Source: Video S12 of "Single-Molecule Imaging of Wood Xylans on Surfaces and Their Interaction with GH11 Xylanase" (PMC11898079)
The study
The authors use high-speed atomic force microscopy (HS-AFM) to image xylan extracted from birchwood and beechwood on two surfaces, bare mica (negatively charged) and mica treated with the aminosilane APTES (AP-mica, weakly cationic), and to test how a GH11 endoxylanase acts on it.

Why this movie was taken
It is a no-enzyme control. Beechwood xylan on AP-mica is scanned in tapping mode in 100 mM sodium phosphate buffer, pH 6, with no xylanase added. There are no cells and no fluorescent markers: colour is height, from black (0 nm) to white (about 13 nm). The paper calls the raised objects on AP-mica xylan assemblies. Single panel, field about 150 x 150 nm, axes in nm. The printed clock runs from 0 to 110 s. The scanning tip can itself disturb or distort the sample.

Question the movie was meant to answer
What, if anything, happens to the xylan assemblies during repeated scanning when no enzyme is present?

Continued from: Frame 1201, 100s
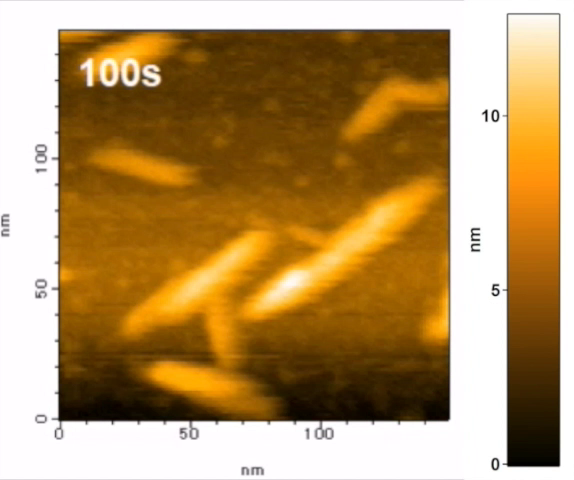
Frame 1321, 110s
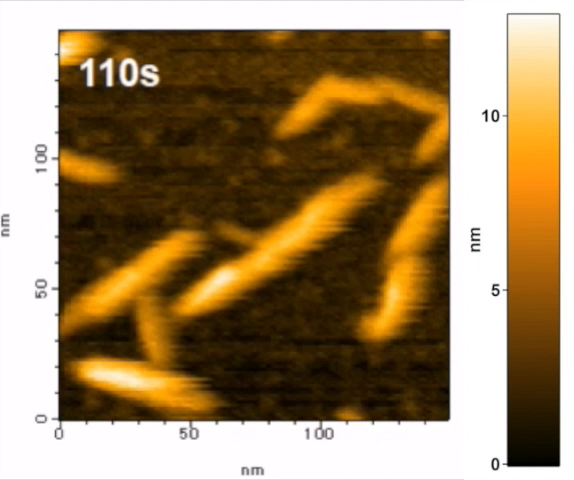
The xylan network ends the movie intact. Once the height baseline settles by about 100.5 s, the assembly beneath the thicker bundle stands near 12 nm, so its low look at 100 s was not chain loss. All the xylan drifts together by about 30 nm, mostly between 101.75 and 105 s. The long rod stays near 90 nm and keeps its raised end, the thicker bundle still joins both neighbours, and the low strand still stops just short of the shorter rod.

The drift brings the tall rod beyond the long rod fully back into view. It has the same narrow waist as at 13.5 s, so it is probably two bundles meeting end to end, not a fresh break.

Over 110 s, then, buffer and tip displace only a few weakly held assemblies, while well-anchored ones neither shorten nor thin. With GH11 xylanase, progressive erosion of anchored rods would therefore suggest backbone cutting; an assembly simply vanishing would not.

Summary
Beechwood xylan chains pack into multi-chain rods on AP-mica, probably held to one another by hydrogen bonding and hydrophobic contacts and to the surface by charge attraction. Other work finds that beechwood xylan also aggregates in water, without any surface [PMC12993250]. Until 13.25 s the scanned area keeps moving, so each rod is tested only briefly. From 13.5 s, apart from brief excursions, one network is followed to 110 s. Its long rod stays near 90 nm, and its junctions, low strand and thicker bundle persist, as do the raised end of the long rod and the waisted rod beyond it. Apparent cuts at 13.25, 24.25 and 34.25 s reflect window motion.

Weakly held xylan behaves differently. A tall hooked assembly loses its limb between 6.5 and 7.25 s. A lower-edge assembly rearranges between 49.5 and 50 s, flips from scan to scan from 60 s, and is gone by 74 s apart from faint traces. The tallest assembly begins to retract at 63.5–63.75 s and is out of view by 71 s; its whole site, including its arm, is bare when uncovered near 99 s.

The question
Without enzyme, most assemblies endure repeated scanning, while a few weakly held ones move or leave. The movie answers this clearly for the followed network: 25.5, 51.75, 77.5 and 110 s show the same rods without progressive shortening, thinning or breakage. The scans at 6.75–7.25, 49.75–50 and 60–63.75 s show rearrangement, and those from 63.75 to 75 s document the losses.

The cause is answered only partly. Tip force, spontaneous release and buffer effects cannot be separated, and an assembly that vanished may have detached whole or in pieces. Drift and height-baseline swings also hide small mass changes. One field cannot give the usual rate of loss, and no enzyme-treated sample is compared here.

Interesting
1. Xylan anchoring is uneven: one assembly swings before leaving, while even the low strand stays. Attachment probably depends on contact area or local charge rather than size. The difference is clear; its cause is uncertain. Varying tapping force, salt and glucuronic acid content would test it.

2. Several rods share directions: the long and shorter rods are nearly parallel, as are the assembly beneath the thicker bundle and the short rod near the tallest assembly's site (25.5 s). The substrate or flow during deposition may orient xylan. Confidence is low because there are few rods and the arch does not fit neatly. Rod angles from many fields, compared with the mica lattice and flow direction, would test this.

3. The surviving rods all become taller in a single step between 66.5 and 66.75 s, by about a quarter of their relief, and stay so to 110 s. Bare surface rises only about 0.5 nm, and the long rod's half-height width hardly changes. So sudden and general a step argues against freed chains settling on the rods; soft, hydrated xylan may be less compressed because the tapping became gentler or the tip changed. That it is not growth is fairly secure; the cause is not reported. The tallest assembly was already retracting by then. Controlled force ramps with a rigid height standard would separate tapping force from tip change.

